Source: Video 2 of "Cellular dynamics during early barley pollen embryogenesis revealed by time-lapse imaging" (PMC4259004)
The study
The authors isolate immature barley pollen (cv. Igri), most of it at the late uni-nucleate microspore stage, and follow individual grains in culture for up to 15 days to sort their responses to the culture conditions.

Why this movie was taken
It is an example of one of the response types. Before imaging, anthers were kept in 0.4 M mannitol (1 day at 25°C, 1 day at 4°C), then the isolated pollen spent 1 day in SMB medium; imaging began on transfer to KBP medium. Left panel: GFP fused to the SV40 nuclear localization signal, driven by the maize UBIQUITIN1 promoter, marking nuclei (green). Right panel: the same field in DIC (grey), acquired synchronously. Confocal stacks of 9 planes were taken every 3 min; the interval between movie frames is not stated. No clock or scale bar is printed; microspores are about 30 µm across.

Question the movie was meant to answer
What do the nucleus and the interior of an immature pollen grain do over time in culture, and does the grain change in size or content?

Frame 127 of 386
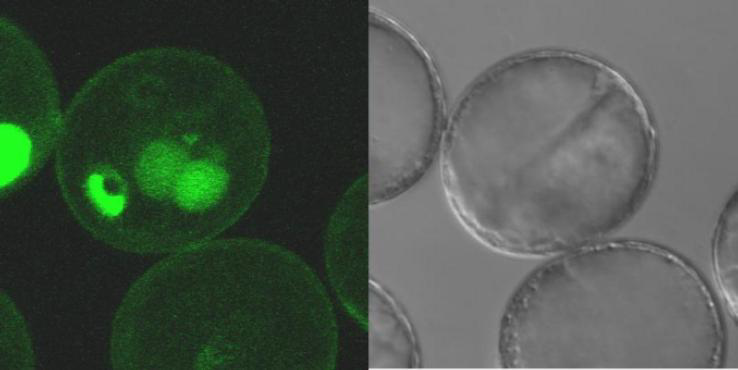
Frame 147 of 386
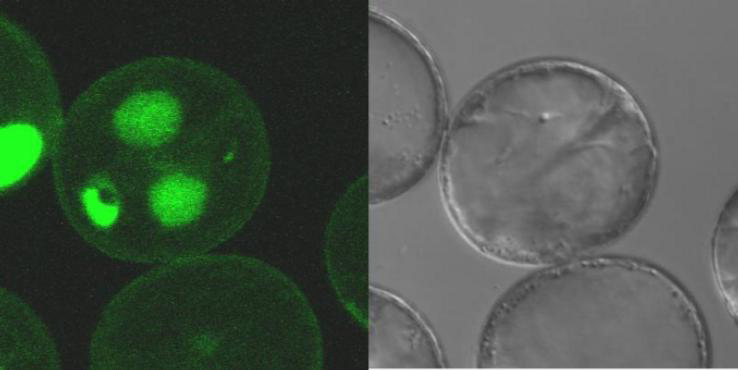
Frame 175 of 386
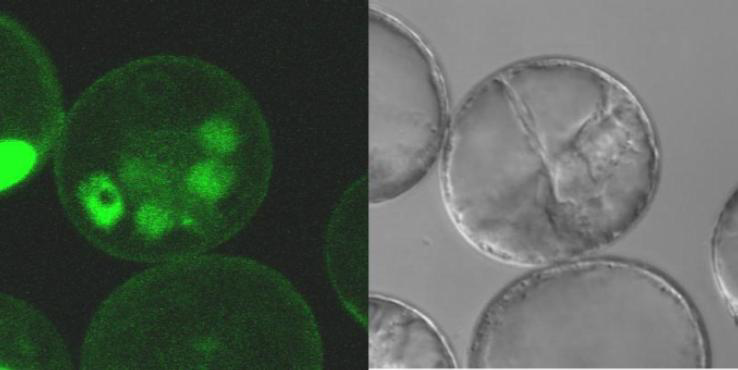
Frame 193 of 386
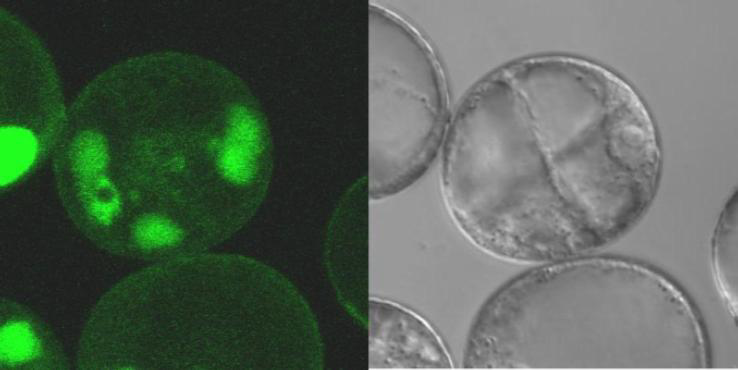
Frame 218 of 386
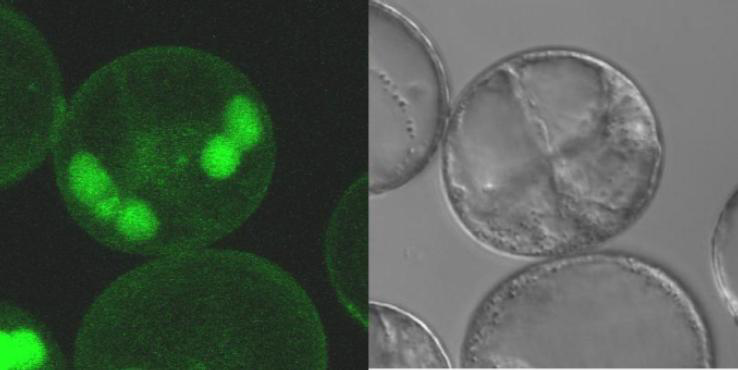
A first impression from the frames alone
One partition may serve two separate mitoses. Seen: two nuclei disperse a few frames apart; at 166-177 one long sheet forms across the grain, and by 188-193 two nuclei lie on each side. Inference: if each side holds one daughter of each mitosis, a single sheet separates both sister pairs and crosses the older band. That would mean the first division left shared cytoplasm and two phragmoplasts merged, closer to cellularisation of a multinucleate cell than to one wall per division. The parentage is inferred, because the nuclei were dim and close together.

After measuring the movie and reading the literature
Two walls in turn form one line
In the one barley pollen grain followed, the long straight partition that quarters it is best read as two new walls, laid down about half an hour or slightly more apart by two separately dividing cells and meeting near the older wall, although no wall stain or continuity test was available to prove it.

The finding is that one straight sheet in a dividing barley pollen grain may separate the products of two mitoses at once, as in a multinucleate cell that becomes cellular. The test cases are one grain and two mitoses. No wall stain, microtubule marker or tracer exists for this movie, so walls and separation of cytoplasm are inferred.

The line and the four nuclei are real. The upper nucleus opens at 159-160 and the lower one at 166. A thin line crosses the grain by 176-178, and two nuclei lie on each side by 188-190. The first reader's guess about parentage holds as far as the nuclei can be followed: both sister pairs straddle the line. One upper daughter is lost for a few frames, so its later identity is by elimination.

The line is not made in one step. Relief in the DIC image rises on the upper half from frame 164, while the lower half stays flat until 170 and rises at 171-175 (same order in a noisier second method). Each half thus appears five to six frames after the nucleus beside it opened, in two of two mitoses. This is what two separate cytokineses would do.

The reporter gives a second test. When the upper nucleus empties, the intact lower nucleus gains about 8-16% of the lost signal, depending on the baseline, and it was already rising. As a control, daughters of the first mitosis refill strongly within six to eleven frames. When the lower nucleus opens, haze on its side of the older band rises by about 20 grey levels, against two to four at first on the other side.

Several measurements go the other way. The strongest relief moves through the old band without a visible pause. One upper daughter crosses the projected band, and a patch on the upper side brightens when the lower nucleus opens. Haze profiles show no clean step at the band. A tilted wall seen in projection would explain most of these; so would a gap, as documented in Brassica microspores (PMC4658426).

The exact geometry repeats in none of four other movies. In Video 8 GFP stays in two lobes beside a first wall, and in Video 5 two closely timed mitoses are followed by two side-by-side lines.

The paper shows this grain in Fig. 2 and labels both the older band and the new line as cell wall separating four cells. Its model draws crossing walls after two divisions.

Conclusion: successive division into quadrants, about 70% likely in this grain. A shared or merged plate is not excluded.

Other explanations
1. Two cells with a gapped or incomplete first wall, so the plates meet in a partly shared region, about 13%. For: a daughter of A crosses the projected band, a patch lights up on the A side, and gapped walls are documented in embryogenic Brassica microspores (PMC4658426). Against: limited GFP exchange.
2. One continuous sheet or merged phragmoplasts in shared cytoplasm (the first reader's idea), about 12%. For: aligned halves, an unbroken front, and 2 of 2 sister pairs on opposite sides. Against: two-step timing tied to each mitosis, limited uptake of A's GFP by B, and haze mostly confined after B opens.
3. The line is only a cytoplasmic strand or a vacuole boundary, about 5%. For: there is no wall stain. Against: it is thin, lasts from about 167 to at least 193, and is labelled CW by the authors in Fig. 2F.

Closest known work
PMC4259004 (opened): the source and the nearest known result. Same grain, same line, interpreted as cell walls separating four cells. What is left as new is only the order and timing of the two halves and the limited GFP exchange, in one grain.
PMC4658426 (opened by keyword passages): Brassica napus embryogenic microspores with gapped, incomplete first walls and nuclei sharing cytoplasm. Same theme of imperfect first walls; different species, and no one-sheet-for-two-mitoses case in the passages read.
PMC7648746 (opened by keyword passages): live imaging of B. napus microspore embryos; no such partition in the passages read.
PMC8656030 and PMC11843592 (search result only, not opened): microtubules in wheat microspores, and time-lapse of early B. napus structures.

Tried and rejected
Measuring a kink between the two halves by line fitting: the angles varied too much (upper 56-73, lower 66-85 degrees) and the fit failed on later frames, so no kink is claimed.
Perpendicular haze profiles across the band: contaminated by the daughter nuclei of A and by vacuole; they do not show a clean step at the band, and are listed as evidence against.
A linear trend for nucleus B over 138-158 predicts 303-309 for frames 160-164 against 343-366 observed, but it is spoiled by a merged segmentation at frame 138; A at frame 160 was a wrong object (B). Neither is used.
Circle fit for the offset between panels: its two DIC solutions disagreed; a 20-21 px offset judged by eye was used.

